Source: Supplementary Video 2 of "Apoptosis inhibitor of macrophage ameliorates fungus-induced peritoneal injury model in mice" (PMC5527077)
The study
The authors compare AIM+/+ and AIM−/− mice with zymosan-induced peritonitis, a model of fungal peritonitis, and test in culture how macrophages and mesothelial cells handle dead-cell debris, with or without a coating of recombinant AIM.

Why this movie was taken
It accompanies the debris assays on mouse bone marrow cells differentiated into M1-like (LPS and IFN-γ) or M2a-like (IL-4 and IL-13) macrophages. Videos 1 and 2 cover these two types; by order this is probably the M2a-like one, but no label confirms it. The debris is heat-killed human mesothelial Met-5A cells. Single panel, fluorescence over a grey transmitted-light image, probably from an incubator fluorescence microscope. In the matching assay macrophages carry CellTracker Green and debris a far-red viability dye (FVD660), so green is probably macrophages and red debris; the colours are not stated for this movie. Mouse genotype, AIM coating, frame interval and scale are not given.

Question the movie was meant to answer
How do the macrophages and the dead-cell debris interact over time, and is debris taken up?

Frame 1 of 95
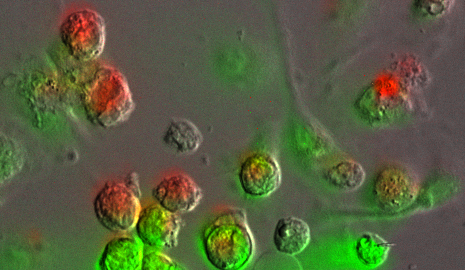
Macrophages here face the job they do in an inflamed peritoneum, clearing dead mesothelial cells. They would normally bind exposed phosphatidylserine and other debris ligands through scavenger and bridging receptors, push an actin-driven cup around the target, and digest it in phagolysosomes. AIM is known from other work to bind dead cells in the peritoneum and enhance their clearance [PMC6223838]; whether it is present here is not stated. M2a-like cells, probably the type shown, generally express many scavenger receptors.

If the labelling matches the paper's assay, CellTracker marks macrophages and FVD660 marks heat-killed Met-5A cells. The debris is still largely whole: FVD660-bearing bodies are rounded, granular and about as large as the rounded macrophages, so engulfing one would demand a great deal of membrane, and piecemeal removal is an alternative. Many are already touching CellTracker-positive cells, notably in the lower cluster, so binding preceded this frame. Some macrophages are rounded, while others are spread with long, thin processes, as adherent, searching cells would be.

Several round cells carry both signals. FVD660 lies off the outline of every labelled body toward the same side, by roughly a sixth of a cell diameter, so this is a channel offset; allowing for it, FVD660 sits centrally inside CellTracker-rimmed cells. That favours earlier uptake, although debris above or below the focal plane would look similar. Granular bodies with little of either dye may be weakly stained dead cells or living unlabelled ones. The coming frames must show whether contact becomes internalisation.

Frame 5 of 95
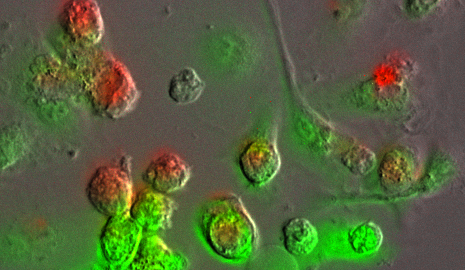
Macrophages are still holding and probing debris rather than swallowing it. In the lower cluster, one CellTracker-positive cell changes from a rounded top to a tapered front pressed against the base of the left FVD660-bearing body, most clearly by this frame. Actin-driven protrusion after receptor binding probably drives this, but no cup surrounds the body, and its rounded outline persists. CellTracker signal over its base could be a thin membrane sheet or simple overlap.

The macrophage beneath the brightest FVD660 fragment reshapes and spreads sideways while the fragment stays against it, so that attachment survives remodelling. The neighbouring pale granular body looks smaller, though a focus or position change could explain this as well as removal.

The isolated, barely labelled cell above the lower cluster travels well beyond the shared field drift while its outline goes from oval to angular to pointed. This one is probably a living, poorly labelled, amoeboid cell, although tumbling in the medium remains possible.

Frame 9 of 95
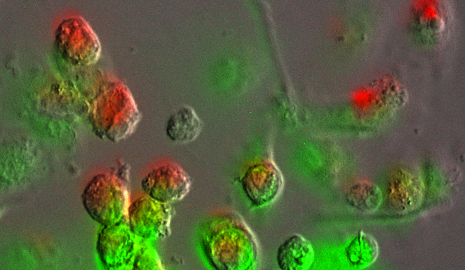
Macrophages are now repositioning their debris cargo and wrapping closer to it, but no body is clearly enclosed. The macrophage under the brightest FVD660 fragment lengthens toward the long process of its neighbour, and the fragment shifts the same way, beyond field drift. It is therefore firmly bound or already taken up, probably tethered through receptors to the moving actin cortex. A ruffled, weakly CellTracker-positive patch appears near that process, perhaps a new lamellipodium, though its owner is unclear.

The curved macrophage draws its side arm closer to the double-labelled granular body, narrowing the gap like a partial cradle. In the lower cluster, CellTracker signal extends farther over the left FVD660 body, whose outline stays intact; advancing membrane or overlapping glow would both fit.

Contact is not always productive: the granular, weakly FVD660-positive body beside the spindle macrophage rounds up and separates. The isolated pale cell notches, rounds again and keeps travelling, favouring a living amoeboid cell.

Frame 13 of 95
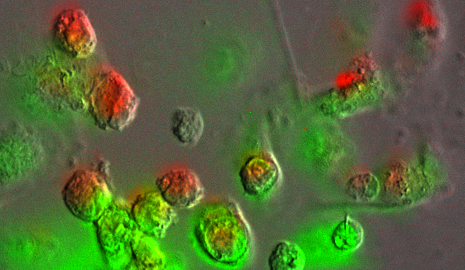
The lower-cluster macrophages now pull on their cargo as well as cover it. The two rounded FVD660-bearing bodies move apart, well beyond field drift, as the CellTracker-positive cell beneath the left one broadens and loosens its outline. CellTracker on that body condenses into a bright wedge along its inner flank, growing steadily over successive frames. This favours a real membrane lobe over static glow, probably actin-driven spreading on bound ligand, but most of the body stays uncovered and intact. The right body loses most of the CellTracker signal over its base, so coverage there was reversible or only overlap.

The macrophage carrying the brightest fragment shortens and thickens toward the process base, drawing fragment and granular body along; actomyosin retraction of its far end would explain this. The curved macrophage's side arm broadens and now abuts the double-labelled body, without visible closure around it.

The isolated pale cell wanders out and partly back, so its movement is not clearly directed, and passive tumbling remains possible.

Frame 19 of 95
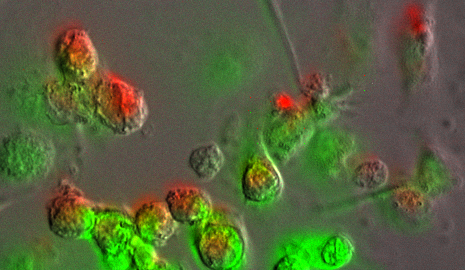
A macrophage now hauls debris while migrating. The cell bearing the brightest FVD660 fragment first thins a ruffled front toward the tailed, double-labelled cell, then pulls up its rear, leaving fine retraction fibres, as expected from actin-driven protrusion followed by actomyosin contraction. The fragment travels with it, while the granular body lags near the process base, so the two are separate cargoes. The fragment still sits at the cell's edge, so attachment is clearer than internalisation.

In the lower cluster, the left FVD660-bearing body loses its round outline: it stretches into a slope toward the macrophages, then a narrow, bright CellTracker bridge joins them. This suggests a pull on softened debris, without enclosure. The right body regains CellTracker, now on the flank facing the large double-labelled cell, which appears to have extended a protrusion to it by this frame.

The curved macrophage's cradle fails: its cell body and the double-labelled granular body move apart. The pale cell passes close to the right FVD660 body and moves off without lasting attachment.

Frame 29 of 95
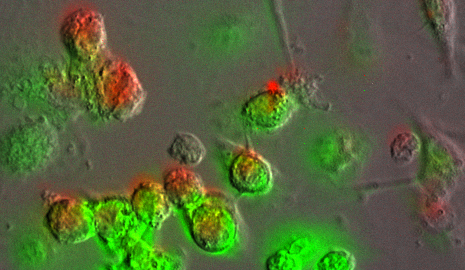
Macrophages now contract and reorganise around cargo they already hold. The cell bearing the brightest FVD660 fragment fails to keep its ruffled front: after spreading along the granular body, it lets go and rounds into a compact oval, as adhesion loss and cortical actomyosin tension would produce. It keeps the fragment at its edge, with fainter FVD660 signal beneath it that could be ingested material or overlap. The granular body stays near the process base and loosens into small pieces, so piecemeal removal is possible, though none is clearly eaten.

The tailed cell lengthens its tail, then rapidly collapses it into short processes. Its FVD660 signal stays within the CellTracker rim throughout, which favours earlier uptake without proving it.

In the lower cluster, the left body rounds up again, so its stretching was reversible, but it keeps the CellTracker it has gained since the first frame, about two and a half times the starting level; spreading membrane fits, with glow from neighbours as an alternative. Coverage of the middle body also increases. The weakly labelled body that left the spindle macrophage drifts or is drawn across to the curved macrophage and settles against its cell body, so debris can change partners. At the field's edge, another macrophage migrates out behind its bright FVD660 cargo, trailing a thin tail.

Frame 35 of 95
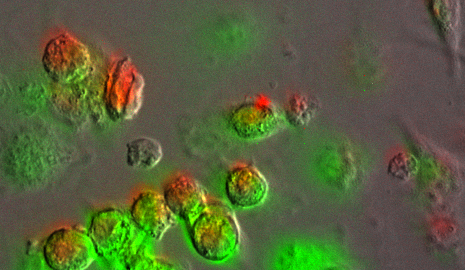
Macrophages here are shedding long attachments and rounding up, while their hold on debris proves selective. The macrophage with the brightest FVD660 fragment flattens into a lower oval and carries it along. FVD660 signal beneath it strengthens, consistent with uptake or merely a focus change. A narrow gap opens between this cell and the granular body, although an unseen tether could still bridge it; the body draws into a compact, FVD660-positive clump as the neighbour's long process shortens and vanishes, probably by retraction. This weakens my suggestion of piecemeal removal.

In the upper-left group, the right FVD660 body narrows and creases lengthwise while the other shifts away, loosening the CellTracker-positive link between them. Macrophage traction on soft debris could fold it, but so could collapse or turning edge-on; no cup closes.

The formerly tailed cell loses its last processes yet keeps FVD660 within its rim, again favouring earlier uptake. A faint ruffled sheet near it may be a lamellipodium. The pale cell alternates between pointed, rounded and notched shapes as it travels away, strengthening the amoeboid reading.

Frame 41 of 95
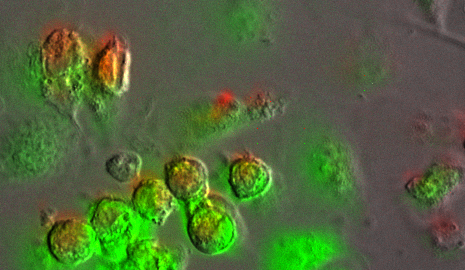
Macrophages now pull debris closer, and two bodies become uptake candidates. The curved macrophage withdraws its long process and contracts into a compact oval against the weakly FVD660-positive body; CellTracker signal then spreads over that body, leaving FVD660 mainly at one edge. Actomyosin contraction with an advancing phagocytic lobe could do this, but one sliding over the other would look similar.

The right body of the lower cluster, which started with FVD660 alone, changes fastest: between frames 38 and 41 it rounds up, gains a clear rim and brightens in CellTracker, to nearly three times its starting level. The large double-labelled cell already presses a CellTracker-positive lobe to its base, and a faint ruffled sheet spreads on its other side, so membrane advancing over the debris is the likeliest reading; a focus change may exaggerate it.

The macrophage carrying the brightest fragment re-spreads from its oval into a thin, blurred front. Fragment and granular clump both travel with it, beyond field drift, so the clump probably remains tethered. An FVD660 streak now runs from fragment into the cell, suggesting uptake or overlap. In the upper-left group, the left FVD660 body elongates into the granular CellTracker-positive cell beneath, which extends a thin process.

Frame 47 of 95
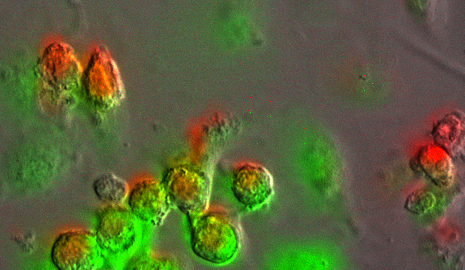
The macrophage carrying the brightest FVD660 fragment now migrates into the lower cluster with its cargo behind it and spreads over the rounded body it meets there, the one that began with FVD660 alone. Its ruffled front lands on that body, then the cell stretches into a narrow trunk whose membrane runs down the body's flank to the large double-labelled cell, while fragment and granular clump follow, drawn closer together. Frontal adhesion with a tethered, trailing rear would explain this; the fragment's position at that rear argues for surface carriage. The covered body now has FVD660 at its centre and CellTracker around it, as an early cup would give, although the macrophage may only overlap it.

The curved macrophage's candidate weakens. The weakly FVD660-positive body re-emerges beside it as a distinct round outline, so the earlier CellTracker coverage was overlap or a reversible lobe. By this frame CellTracker signal overlies it again, but closure is still unproven.

At the field's edge, a very bright FVD660 cargo and a second granular FVD660 body enter from outside and come up against the curved macrophage. In the upper-left group, the two FVD660 bodies draw together and the right one loses its crease, so its folding was reversible or a turn, without enclosure.

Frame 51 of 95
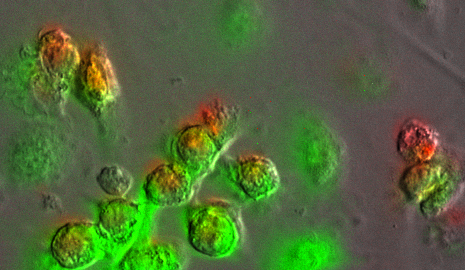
The macrophage trailing the brightest FVD660 fragment now switches anchors. Its narrow trunk lets go of the large lower cell, swings across and merges with the ruffled edge of the next double-labelled cell, which broadens toward it. Adhesion release followed by actin-driven re-spreading and cortical contraction would explain this, and it pulls fragment and cells into one chain.

The body the trunk had spread over is carried up toward the fragment and becomes smoothly round, with CellTracker-positive membrane along its base and one flank and thin curved veils outside the other flank. Because this body started as FVD660-only debris and now moves with the trunk, a phagocytic cup drawing it in is the best explanation, and this is the strongest uptake candidate so far. Its outline is still distinct, so it could yet be held in a surface fold.

At the field's edge, the curved macrophage presses against the bright-cargo cell along a CellTracker-bright seam. The brightest FVD660 signal shifts to the base of the adjoining granular body, so that cargo was probably surface-held, although cell rotation could also move it. No complete engulfment is proven.

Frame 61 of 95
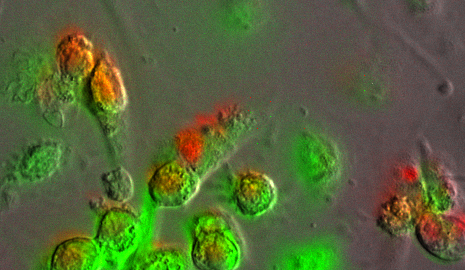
The fragment-bearing macrophage now seems to take its debris body in as it spreads. The rounded body loses its smooth rim within about three frames (52 to 55) and becomes a compact, FVD660-rich core lying in a granular CellTracker-positive sheet formed by the widening trunk. CellTracker over it falls by almost half, to the thin sheet's own level, as expected if a bulging wrap flattens into a spreading cell; membrane sliding off the debris remains possible. The core gains FVD660 relative to other debris, by compaction or loss of overlying material, although the dye display is also brighter everywhere in this frame. Fragments stay along the sheet's edge.

The large double-labelled cell below pushes out a broad CellTracker-positive lobe while FVD660 stays mainly in its body, as expected if the debris is internal, though overlap remains possible. From the upper-left group, a macrophage lengthens its process to the pale cell, which sits at its tip from about frame 57; capture is unproven. At the field's edge, the clustered cargo rearranges and separates, and the CellTracker-positive cell elongates, again without clear engulfment.

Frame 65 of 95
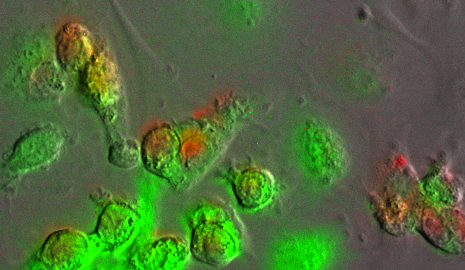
The double-labelled macrophage beside the FVD660-bright core now rolls or crawls up along the granular sheet and presses against the core. It moves far beyond field drift, losing its visible contact with the bright CellTracker stalk below, then changes from round to asymmetric: FVD660 stays in the rounded part while a granular CellTracker-positive lobe spreads beneath the core. Actin-driven spreading with release of the old attachment would explain this. The core becomes more compact, with CellTracker signal and a curved edge crossing it by this frame. That adds to the case that the core is enclosed, but a membrane fold lying over it would look the same.

The upper-left macrophage shortens and thickens its process, and the pale cell is drawn along at the tip, rounding up and coming against the double-labelled cell. This strengthens the case for tethering, though not ingestion. CellTracker also increases over the right FVD660 body, by spreading membrane or a focus change.

At the field's edge, the CellTracker-positive cell retracts its long process and becomes compact among its cargo.

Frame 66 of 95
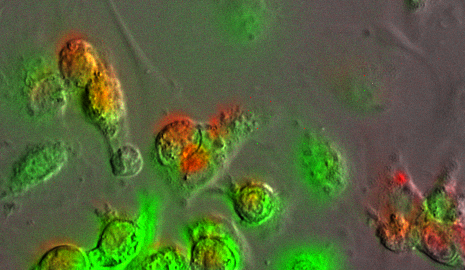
The double-labelled macrophage now climbs quickly onto the granular sheet and over the FVD660-bright core. Within one frame interval it moves well beyond the field drift, while the core stays in place relative to its neighbours, so the macrophage is moving rather than hauling its cargo in. Its curved edge now crosses the core, and its CellTracker-positive lobe thins out behind and below. Cortical contraction, with adhesions released at the rear and gained on the sheet, would explain this, though rolling is possible. The core protrudes past the edge, so this is overlap or partial covering, not closure. The macrophage's FVD660 signal also strengthens, but debris elsewhere brightens too, so this is not evidence of uptake.

The pale cell's contact with this macrophage proves brief: a clear gap opens between them. The pale cell stays at the tip of the upper-left macrophage's process, which shortens further, supporting a tether under contraction without showing ingestion.

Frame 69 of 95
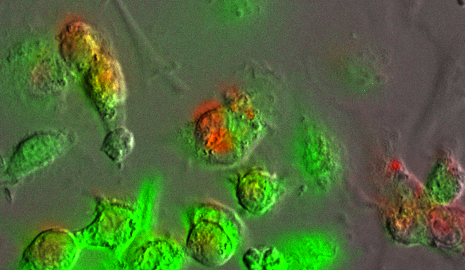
The granular macrophage sheet now contracts, gathering the double-labelled cell, the FVD660-bright core and the bright fragments into one compact complex. Its pointed lower corner and far extension withdraw into a smooth, rounded margin, probably through cortical actomyosin tension after adhesion release. The core and double-labelled cell both move toward the fragments, well beyond field drift. My last note credited only the climbing macrophage with movement; the sheet is now probably pulling in both.

FVD660 in that cell and core forms an almost continuous band, flanked by CellTracker-positive sheet along the inner side and base. The previously round cell narrows to a half-moon outline, from compression, turning or partial covering. This is the closest wrapping so far, but the outer side has no convincing CellTracker-positive cover, so enclosure is unproven. The thin link to the round neighbour below parts as the sheet withdraws.

The pale cell stays at the upper-left macrophage's process tip and turns angular, favouring a living, tethered cell over ingestion.

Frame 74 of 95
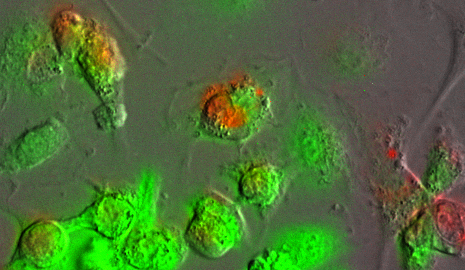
The central macrophage now anchors and spreads a thin membrane skirt around the mass it has gathered. Faint curved veils and a basal strand appear beyond its rim while the FVD660-rich half and CellTracker-positive half pack into one rounded complex, moving away from the lower cells beyond field drift. Actin-driven lamellipodia around a contracted cell body would explain this. The core's separate outline is lost, which fits engulfment or tight packing. FVD660 overhangs one side by little more than its constant offset, so that overhang is no evidence of debris outside, but no CellTracker rim covers that side and closure stays unproven.

The upper-left macrophage pulls the pale cell nearer as their link shortens. The pale cell becomes angular and two-lobed without gaining CellTracker cover, so it remains tethered rather than eaten.

At the field's edge, the rounded double-labelled body flattens into a thin granular sheet with a CellTracker-positive oval inside and scattered FVD660 granules, probably a spreading macrophage already carrying ingested fragments, as an elongated CellTracker-positive cell emerges beneath it. An FVD660-positive strand tightens between this junction and the bright fragment, suggesting traction on debris. The large lower cell draws its lobe back into a single oval.

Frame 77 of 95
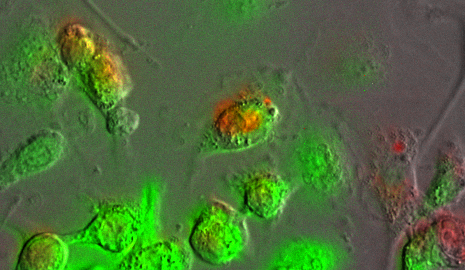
The central macrophage now tucks its gathered debris further into its body, giving the strongest uptake appearance so far. The complex flattens from round to oval, and much of the FVD660 signal settles into two rounded lobes above a vesicle-rich, CellTracker-positive base with a taut margin. Cortical contraction around internalised debris would do this. Once FVD660's constant offset is allowed for, nearly all of it lies within the cell's outline, which supports uptake, though one focal plane cannot exclude cargo lying on top. The skirt withdraws on one side and ruffles on the opposite one as a rear point draws out, suggesting renewed polarity.

The two round, double-labelled neighbours below gain a CellTracker-positive bridge, probably a short adhesive protrusion. At the field's edge, the FVD660 strand fades as the thin, granule-bearing cell shifts away from the junction with the bright fragment still on it, consistent with release or tearing under traction.

In the upper-left group, a faintly FVD660-positive body loses its outline against the granular macrophage; covering, spreading or defocus could explain this. The pale cell rounds up, still tethered and uncovered.

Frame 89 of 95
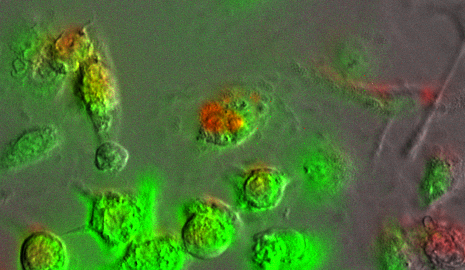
The central macrophage now consolidates its cargo: the FVD660 signal gathers into compact, separate lobes, with the vesicle-rich CellTracker base kept. Debris settling into large phagosomes would explain this and strengthens the uptake reading; allowing for FVD660's offset, the lobes lie inside the outline, but the outer one has no clear CellTracker rim, so closure is unproven. The rear point withdraws late and a thin skirt surrounds the cell, so the polarity I suggested was not sustained.

At the field's edge, the flat, granule-bearing cell pulls free of its neighbours and migrates, narrowing to a stalk and then quickly stretching into a thin band with a CellTracker-positive flank. FVD660 granules and the bright fragment travel with it and fine retraction fibres stay behind, as adhesion release and crawling would leave. FVD660 carried inside so thin a cell is good, if indirect, evidence of earlier uptake; surface carriage is not excluded.

The upper-left macrophage narrows as its pale partner moves away on a drawn-out tether, again without being covered. Below, the smaller round double-labelled cell keeps an FVD660-positive centre inside a CellTracker-positive surround, consistent with earlier uptake.

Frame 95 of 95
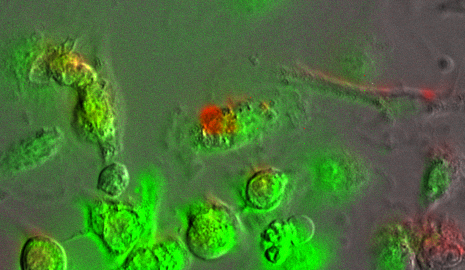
The central macrophage re-spreads around cargo it still holds. It lengthens away from its debris into a thin, vesicle-dotted sheet, probably by lamellipodial spreading. The inner FVD660 lobe becomes dimmer and mixed with CellTracker signal, as an internal phagosome would look, though a focus change is possible. The brighter lobe stays compact at the cell's edge, within its outline once FVD660's offset is allowed for. Uptake is therefore likely, but complete closure is never proven.

A CellTracker-bright macrophage in the lower cluster balloons out a large, clear bleb while its body clumps into knobs. The bleb is lost from view once, then seen again. Membrane detaching from the cortex under pressure would explain this; the cell is probably injured or dying, but cause and death are unproven.

The pale cell, still tethered, reaches the angular lower macrophage without being covered. The thin FVD660-bearing cell at the field's edge narrows further with its bright fragment; the thickest straight strand behind it vanishes within one frame (90 to 91), so it was probably a retraction fibre or tether that let go.

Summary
Macrophages should clear dead cells by binding them through receptors, pulling with actomyosin and closing membrane around them. Here binding and traction are clear, and one debris body can be followed to probable uptake. At frame 1 CellTracker-positive macrophages already touch rounded FVD660-positive debris. By frame 19 one crawls with a bright fragment at its edge, while the lower-cluster macrophages reversibly stretch a body. A second lower body, FVD660-only at first, gains CellTracker by frames 38–43 as the fragment-bearing macrophage's front reaches it, is carried up that cell's trunk by frame 51, and loses its separate outline by frame 55, leaving an FVD660-rich core in a spreading sheet. From frames 65 to 74 the sheet contracts, packing core, another double-labelled cell and fragments into one complex. FVD660 settles into compact lobes by frames 77–89, and the macrophage re-spreads around them by frame 95. At the field's edge, a thin cell with FVD660 granules stretches and migrates. The frame interval is unknown.

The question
Partly answered. If the labels follow the matching assay, macrophages contact debris repeatedly, hold it while moving, deform it and sometimes lose it or pass it between them (frames 5–51). Uptake is likely for the central macrophage: frames 42–55 show membrane spreading around a debris body whose outline then disappears, frames 66–77 show packing, and frames 89–95 show lobes kept while the cell re-spreads. FVD660 is shifted to one side of every cell by about a sixth of a cell diameter; allowing for this, the lobes fall inside the outline. No frame shows a closed cup, because one focal plane cannot separate inside from above. In companion Video 1, a round FVD660-positive body likewise loses its separate outline against a macrophage, within about two frames. Double-labelled cells present at frame 1 probably ate earlier. The movie cannot show an effect of AIM or M2a polarisation, since neither condition is confirmed and no matched control is included.

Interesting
1. A macrophage may swallow a dead cell nearly its own size, whole (frames 38–77). The body can be followed from FVD660-only, through CellTracker cover, to a core in the spreading cell. Confidence is moderate, as it may be held in a surface fold, and a second macrophage's lobe also touches it. Confocal stacks with a membrane reporter would test closure.

2. FVD660-only bodies become CellTracker-rich: the upper-left ones gain about fivefold over frames 1–95, against about 1.5-fold in reference macrophages, and the lower-left one more than doubles by frame 9. Spreading macrophage membrane, or CellTracker passing into dead cells, could do this. The change is clear, its cause uncertain. A membrane reporter with a pH-sensitive debris dye would separate covering from phagosome acidification.

3. The pale cell stays at a macrophage's process tip from about frame 57 to 95 without being covered. This may be adhesion to a living cell that resists engulfment. Tethering is fairly convincing; viability and resistance are guesses. Lineage and viability markers, with CD47–SIRPα blockade, would test them.

